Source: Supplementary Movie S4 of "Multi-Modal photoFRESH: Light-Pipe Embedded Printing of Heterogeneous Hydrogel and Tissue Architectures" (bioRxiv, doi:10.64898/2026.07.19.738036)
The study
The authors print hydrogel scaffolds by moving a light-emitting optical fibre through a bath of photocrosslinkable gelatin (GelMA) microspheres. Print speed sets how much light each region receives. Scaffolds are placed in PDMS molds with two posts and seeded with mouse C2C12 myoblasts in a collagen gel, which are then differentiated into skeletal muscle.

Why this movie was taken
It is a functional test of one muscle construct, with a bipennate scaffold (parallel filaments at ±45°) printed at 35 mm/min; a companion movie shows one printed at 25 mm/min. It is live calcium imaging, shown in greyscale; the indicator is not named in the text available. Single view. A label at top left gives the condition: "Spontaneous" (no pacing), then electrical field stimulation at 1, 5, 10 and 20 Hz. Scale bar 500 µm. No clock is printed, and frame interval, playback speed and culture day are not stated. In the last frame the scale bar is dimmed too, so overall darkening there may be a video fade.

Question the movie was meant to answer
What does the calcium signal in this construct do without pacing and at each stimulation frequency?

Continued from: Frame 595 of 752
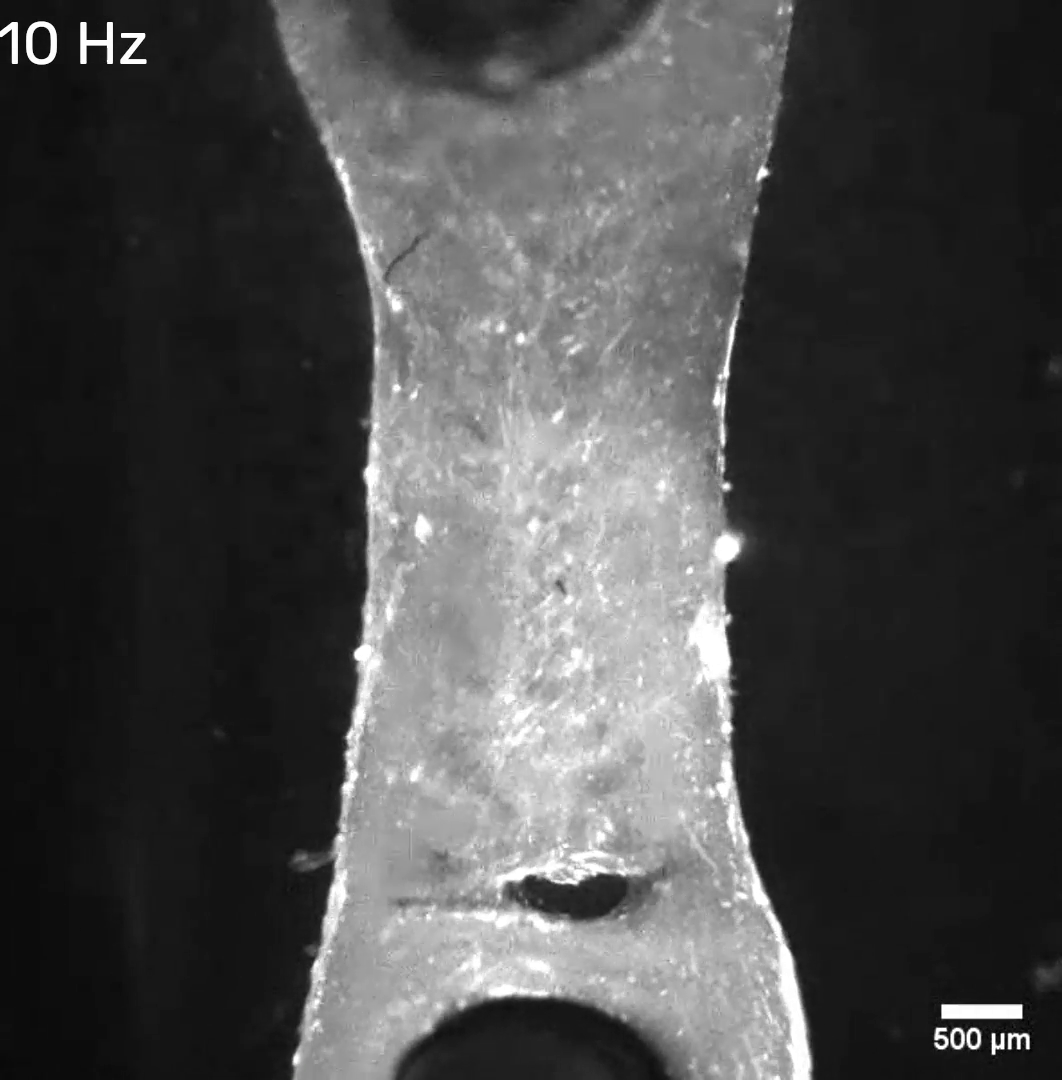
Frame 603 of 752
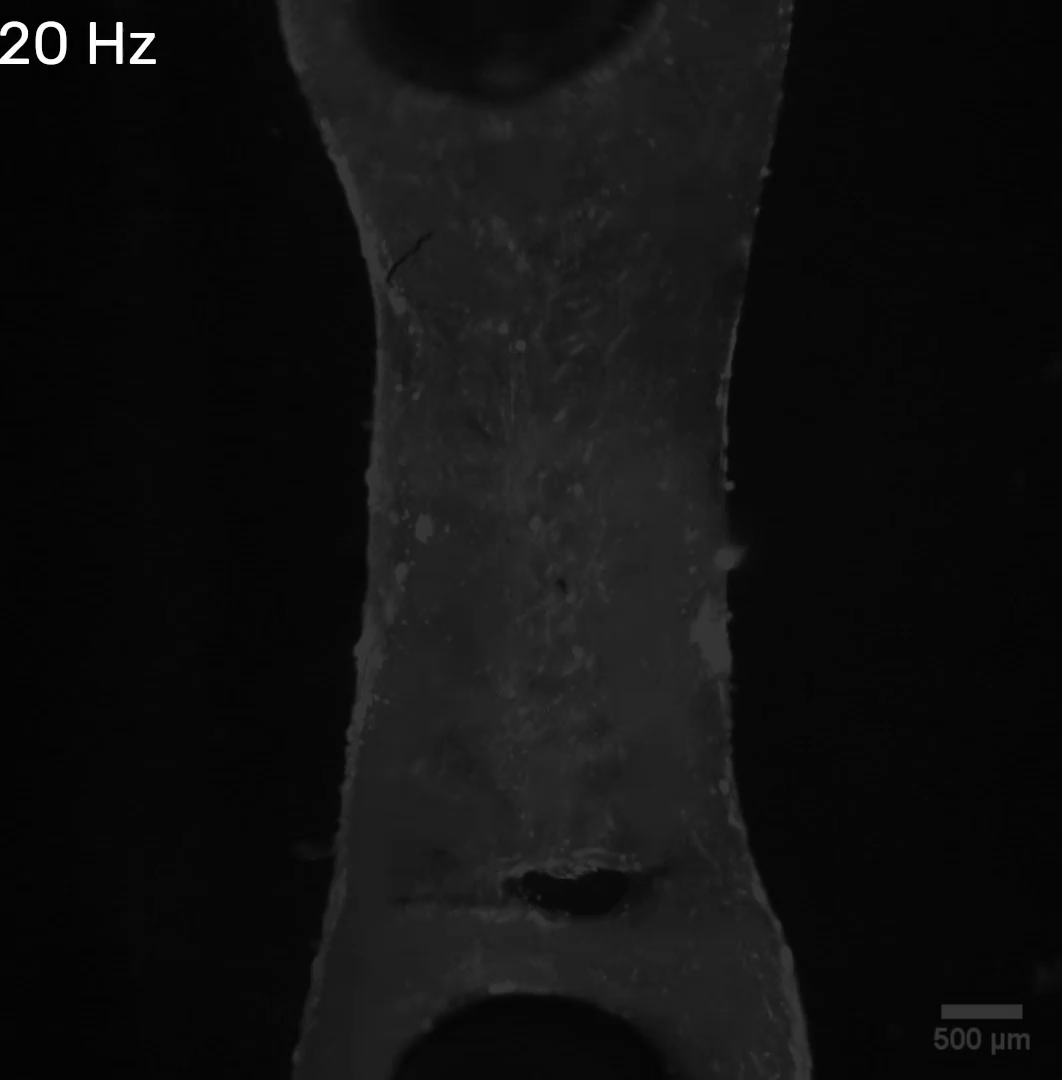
The myotubes are already in a raised-calcium state as the 20 Hz block opens, after clearing much of their last 10 Hz response. In that final response, the lower midline streaks drop from well above the tissue to near its level within two frames, a larger loss than the fade gives the scale bar, so SERCA was probably still clearing calcium.

The 20 Hz frame is mid-fade, but one free edge forms a broad band and the dense patch is solid, each about as bright as the dimmed bar. Upper midline streaks stand out again while the lower ones are weaker, so the late 10 Hz dimming of the upper midline was probably recoverable, although the display contrast also changes between clips.

The muscle is shorter again: landmarks near its two ends are about 40 µm closer than late in the 10 Hz block, and the posts have moved inward by a further 30 to 40 µm. Pulses 50 ms apart favour fused contraction, but the step happened between clips, so slow compaction or settling may contribute. One active frame cannot separate a plateau from a single transient.

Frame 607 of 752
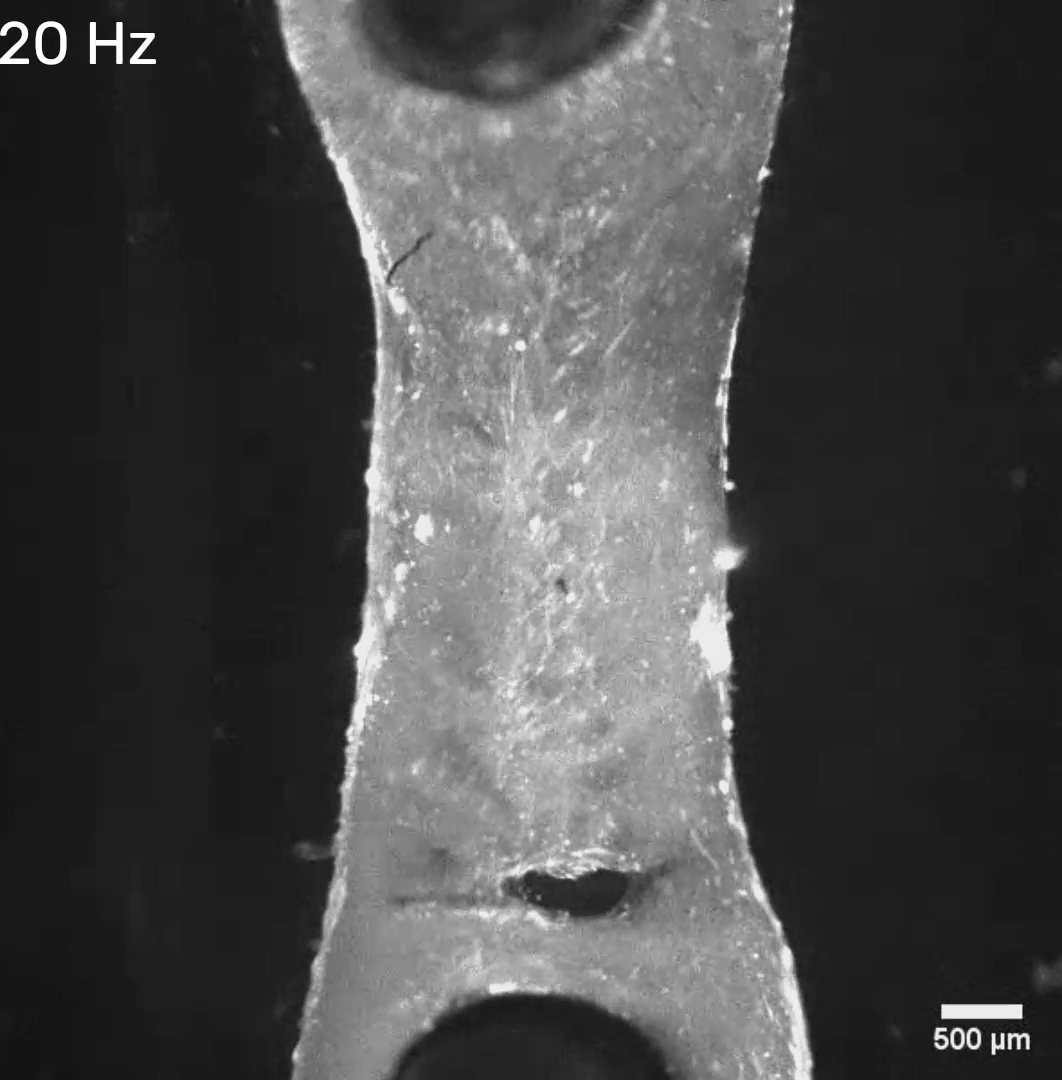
The myotubes hold calcium raised and nearly steady as the 20 Hz block comes to full brightness. Once the fade-in is allowed for, the dense edge patch, both free edges, the midline and the gap's rim each change by only a few per cent between frames. At the start of 10 Hz the same regions fell by about a tenth over this stretch and the patch broke into streaks. With pulses 50 ms apart, release is probably outpacing SERCA uptake, so transients are fusing across much of the tissue.

The broad edge band seems to thin into a bright rim with separate spots, but its average signal does not fall. The solid look in the first frame probably comes from clipped areas dimmed by the fade, so it is not evidence of clearance. Clipping could still hide a partial fall in the brightest cells.

The tissue stays short without twitching: landmarks near its two ends keep the closer spacing they had at the block's opening to within a few micrometres. Held calcium and held length together suggest a fused contraction, although a brief ripple between frames could be missed.

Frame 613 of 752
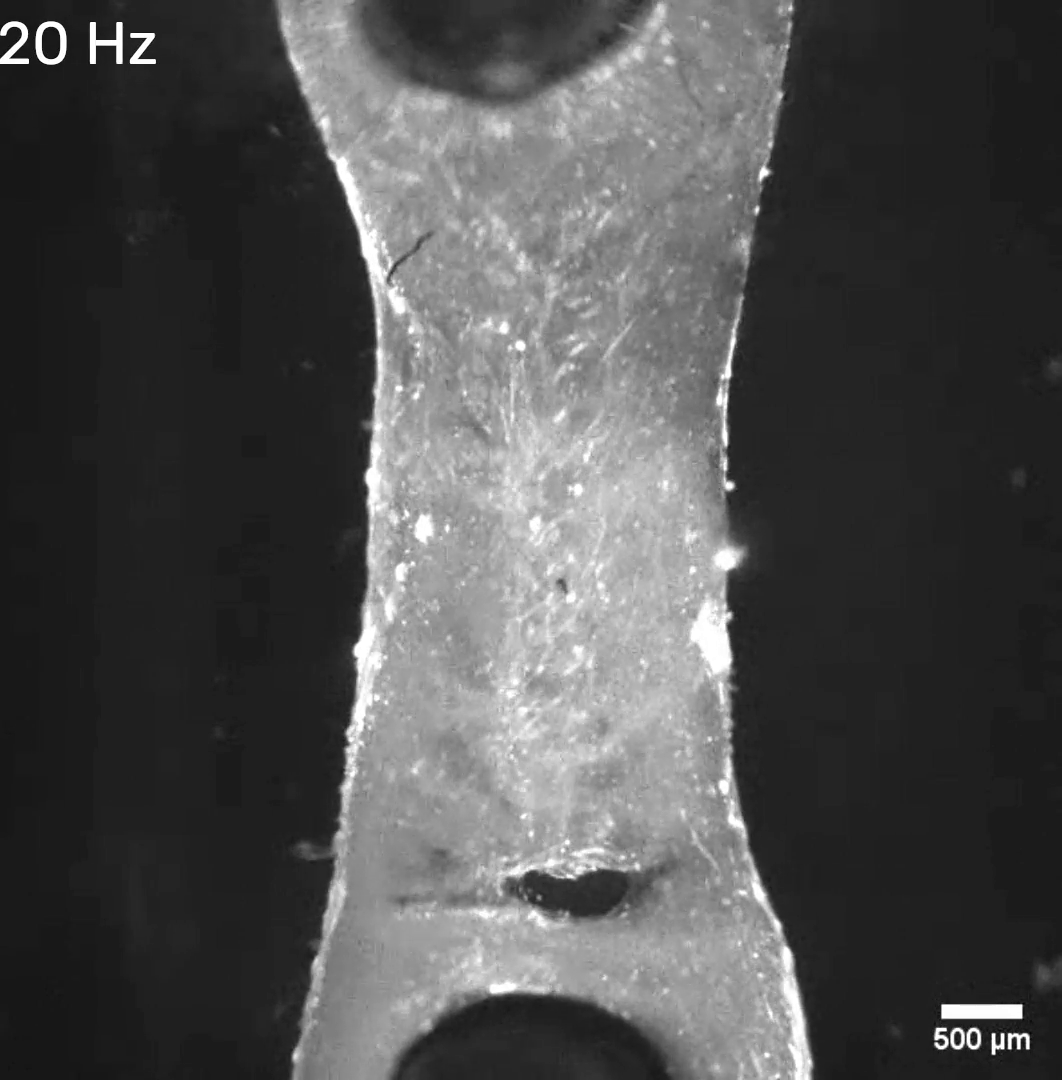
The muscle holds calcium raised rather than releasing and clearing it in waves, which strengthens the case that transients are fusing in many myotubes. Over six frames, about one full cycle at 5 Hz, both free edges, the midline streaks and the gap's rim stay lit in the frames compared, and the dense patch stays solid. The scale bar is essentially at full brightness, so the fade is not hiding a fall. With pulses 50 ms apart, SERCA probably cannot empty the cytosol before RyR1 reopens, so release and uptake roughly balance. Sampling in step with the pulses, a brief missed dip or slow indicator unbinding could also look steady.

Lower midline streaks soften slightly, then sharpen again, a change close to flicker. The plateau is widespread, though probably not uniform: the upper waist beside the patch stays dim.

The gap and edges hold still, but in a shortened position: landmarks near the two ends are about 50 µm closer than at the 5 Hz peaks and no longer twitch. Sustained calcium therefore goes with sustained shortening, as in tetanus, though its onset was not recorded.

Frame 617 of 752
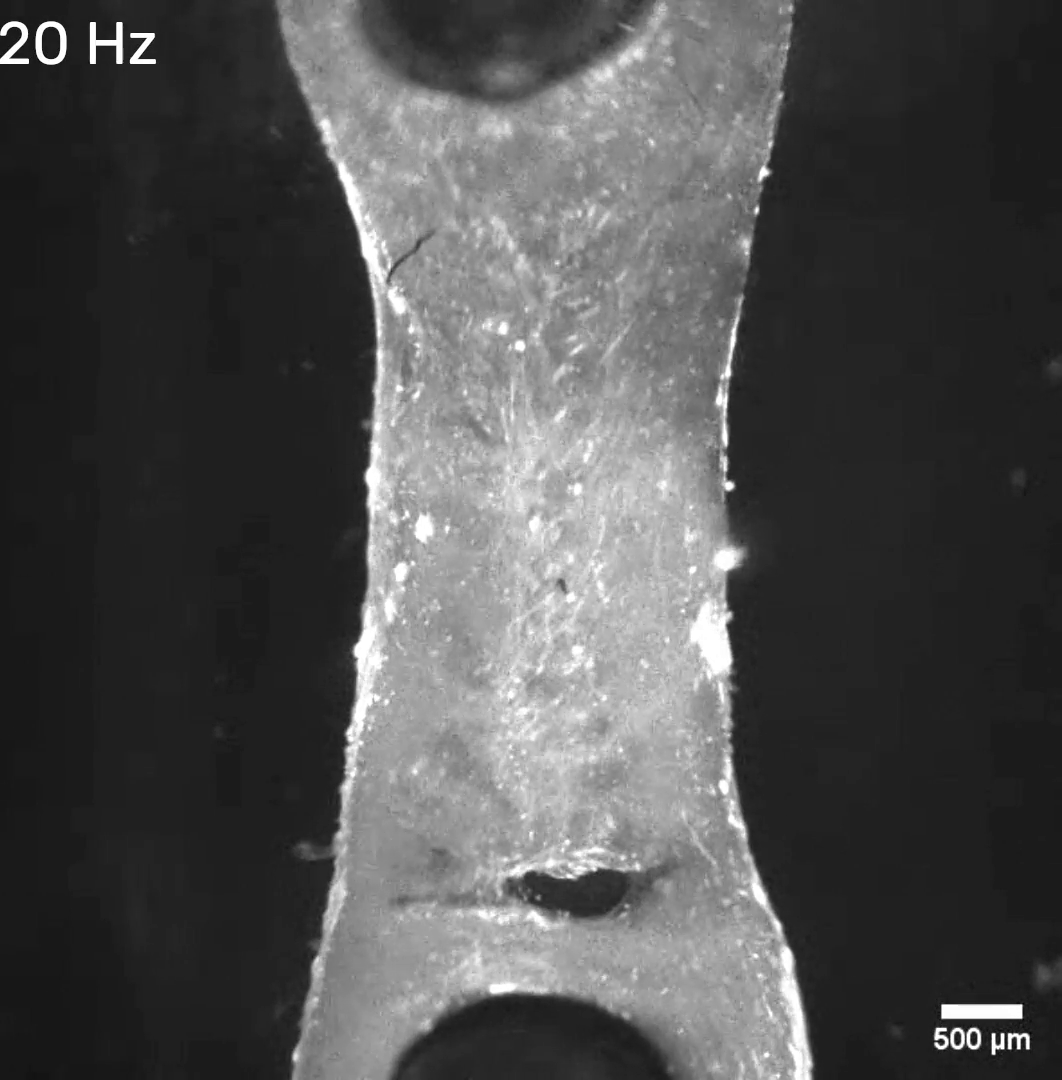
The muscle is still holding its calcium raised at 20 Hz, which strengthens the case for fused transients. Both free edges, the lower midline streaks and the gap's rim stay lit, and the dense patch stays solid, including across successive frames in which 5 Hz waves rose or fell clearly. Judged from the spacing at 1 and 5 Hz, 20 Hz pulses fall about 1.5 frames apart, so successive frames sample different phases. Sampling in step with the pulses, which I raised earlier, is therefore less likely, though slow indicator unbinding or averaging within an exposure could still smooth real ripples. Release through RyR1 is probably balancing SERCA uptake.

The plateau is not perfectly even: an oblique streak beside the upper midline and a small midline body fade slightly, perhaps because a few myotubes miss pulses, but this is close to flicker. There is no tissue-wide decline to suggest fatigue yet. The tissue stays at its shortened length to within a few micrometres, with no rhythmic twitch, so contraction looks as smooth as the calcium signal.

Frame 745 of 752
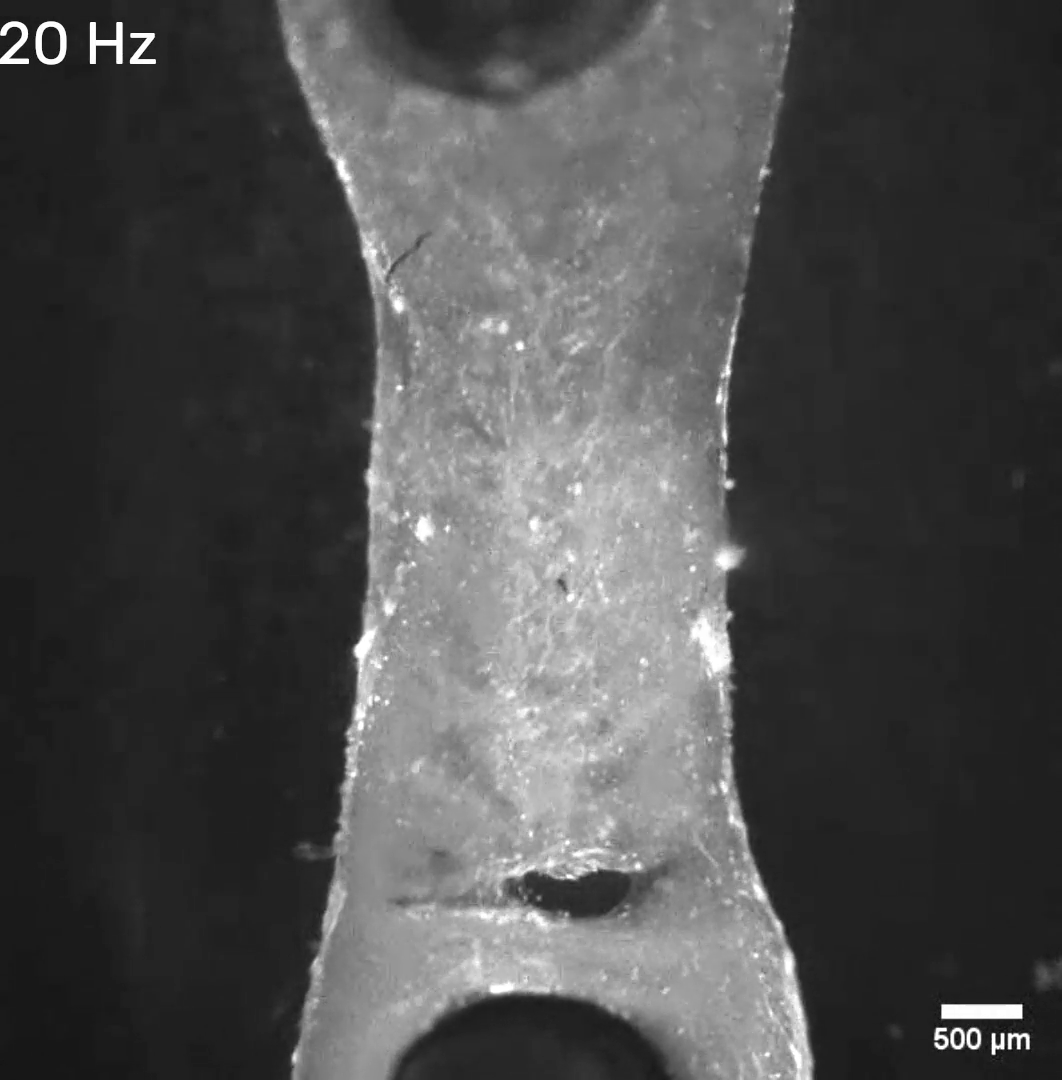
Late in the 20 Hz block, the muscle no longer sustains its early calcium plateau: the signal has sagged without large shared waves returning. The scale bar stays at full brightness, yet the free edge opposite the dense patch is about 7% dimmer and the upper midline about 5%. The patch has lost some of its solid area, while the gap's rim and lower midline hardly change.

The muscle also gives back some of its shortening: landmarks near its two ends have moved apart by about 13 µm of the 116 µm gained since the unpaced clip. Bleaching cannot lengthen tissue, so the calcium fall is probably at least partly real and costs force. This resembles high-frequency fatigue. In muscle generally, potassium build-up and sodium-channel inactivation make action potentials fail, while store depletion or RyR1 inactivation can reduce release. SERCA would then outpace a weakened release until a lower balance is reached.

Some bright rounded bodies also fade and fine texture softens, so bleaching or focus drift may contribute. Without a recovery period, reversible fatigue cannot be separated from damage.

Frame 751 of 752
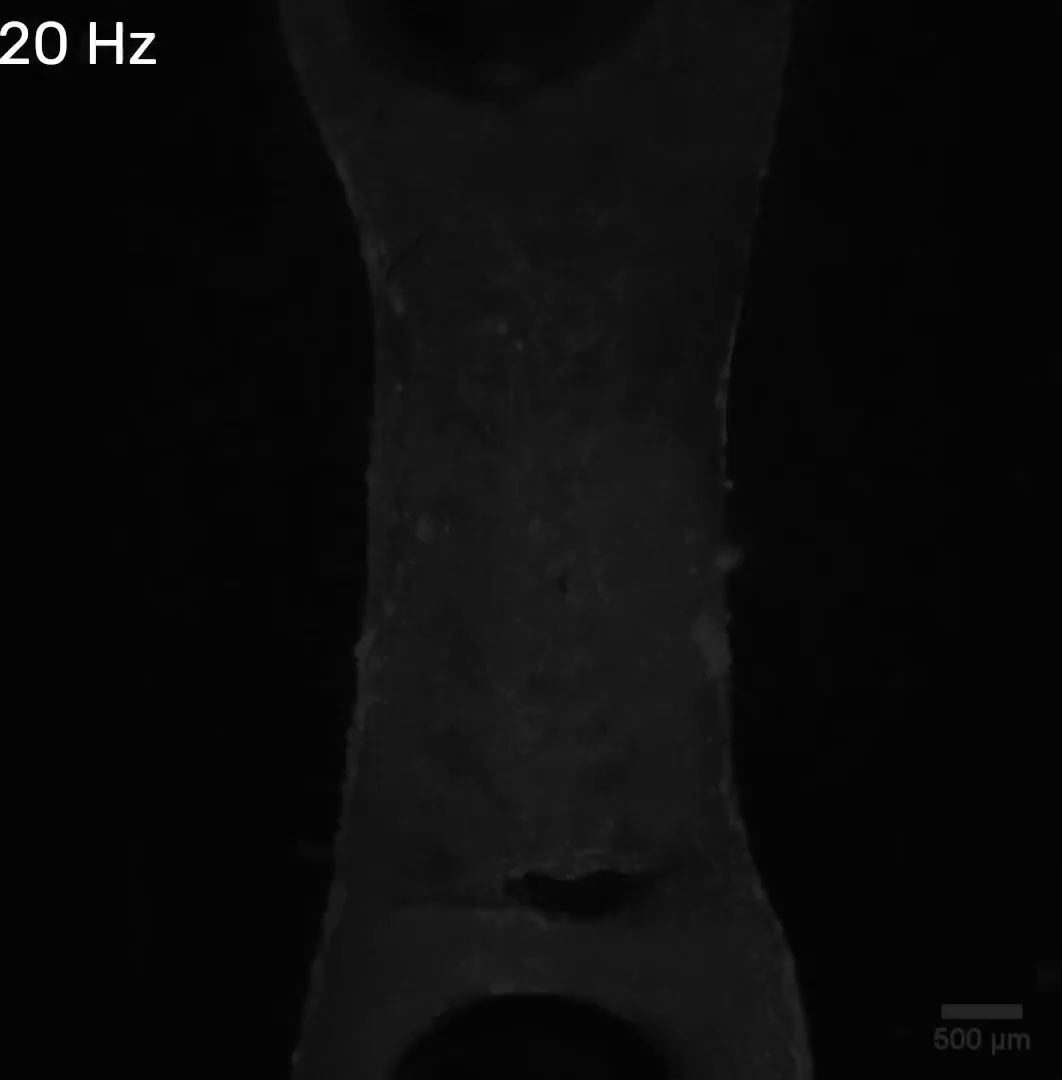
The muscle shows no clear change in its calcium state as the 20 Hz block ends. The scale bar dims in step with the tissue, so this darkening is the closing video fade rather than SERCA emptying the cytosol. Relative to the bar, the dense edge patch, gap rim, free edges and midline keep much the same pattern, with no shared release or clearing, and the tissue stays shortened. The myotubes are therefore probably still at the lower, sagged balance of weakened release and uptake. Small changes in single cells would be lost at this signal level.

The movie ends under the 20 Hz label, so it shows no recovery that could separate fatigue from bleaching or damage. Overall, the construct beat rhythmically but weakly without pacing, mainly along its edges. It gave full shared transients with twitches at 1 and 5 Hz that largely cleared, smaller partly cleared swings around a shortened length at 10 Hz, and a nearly smooth, then sagging, plateau with held shortening at 20 Hz. Movement shows contraction, but force itself was not measured.

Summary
Myoblast-derived muscle anchored between two posts turns excitation into calcium release and contraction. In skeletal muscle generally, Cav1.1 opens RyR1, SERCA clears the calcium, and slow clearance lets transients fuse. Unpaced (frames 7–147), the construct beats on its own about every six frames: the free edges brighten by up to 40%, the interior weakly, with twitches up to about 16 µm. At 1 Hz (155–300), full responses come at frames 165, 193, 221, 249 and 277, adding oblique midline streaks, the gap rim and a dense edge patch; spontaneous edge beats continue between pulses, then thin out. At 5 Hz (305–447), responses come every 6.25 frames, one per pulse, and mostly clear, each with a 20–30 µm twitch. At 10 Hz (453–597), swings are smaller and the tissue stays shortened. At 20 Hz (603–751), calcium is held nearly steady and twitches vanish, then both calcium and shortening partly sag.

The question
The movie answers most of this. Without pacing there is a weak, shared spontaneous rhythm, so the construct is not silent. At 1 and 5 Hz synchronous transients follow the pulses and largely clear (165, 249, 313, 445). At 10 Hz clearance is partial (457, 509, 595); following every pulse is likely but not resolved. At 20 Hz large waves disappear, probably by fusion (613, 617), with a later sag (745); frame 751 is in the fade. Only every second frame was examined, giving about 1.5 samples per 10 Hz pulse, so spacings at 10 and 20 Hz are unreliable. Clipping, fades and changed contrast between clips prevent comparing amplitudes across conditions.

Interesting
1. Two populations of myotubes. Spontaneous beats light mainly the edges, while pacing recruits the silent midline and gap rim. Edge cells may be coupled or share a pacemaker; midline cells may be excitable but lack a trigger. High confidence in the rhythm and pattern, low in cause. The companion construct shows a weaker shared unpaced rhythm. Test: fast imaging with a voltage dye, with sodium-channel or gap-junction blockers.

2. Sustained shortening. Twitches move the tissue but not visibly the posts. Yet the posts approach by about 45, 85, 120 and 150 µm in the 1, 5, 10 and 20 Hz clips, in steps between clips, while dish debris stays still. The companion construct's posts move little. Rising tone, tetanic force or compaction could explain this; near-equal steps, already present at 1 Hz, argue against tetanus alone. During 20 Hz the muscle gives back about 13 µm as calcium sags, favouring real weakening over bleaching alone. Moderate confidence. Test: continuous post-deflection recording with recovery and a myosin inhibitor.

3. Following at 10 Hz. Waves seem about six frames apart, suggesting alternate-pulse responses. However, the rise looks slow and shortening seems to precede calcium, the reverse of 5 Hz. That is what undersampling a response to every pulse would produce. The dense patch, which seemed out of step, follows 5 Hz pulses with a steady lag of about 10–20 ms. Moderate confidence. Test: imaging above 100 frames per second with logged pulses.

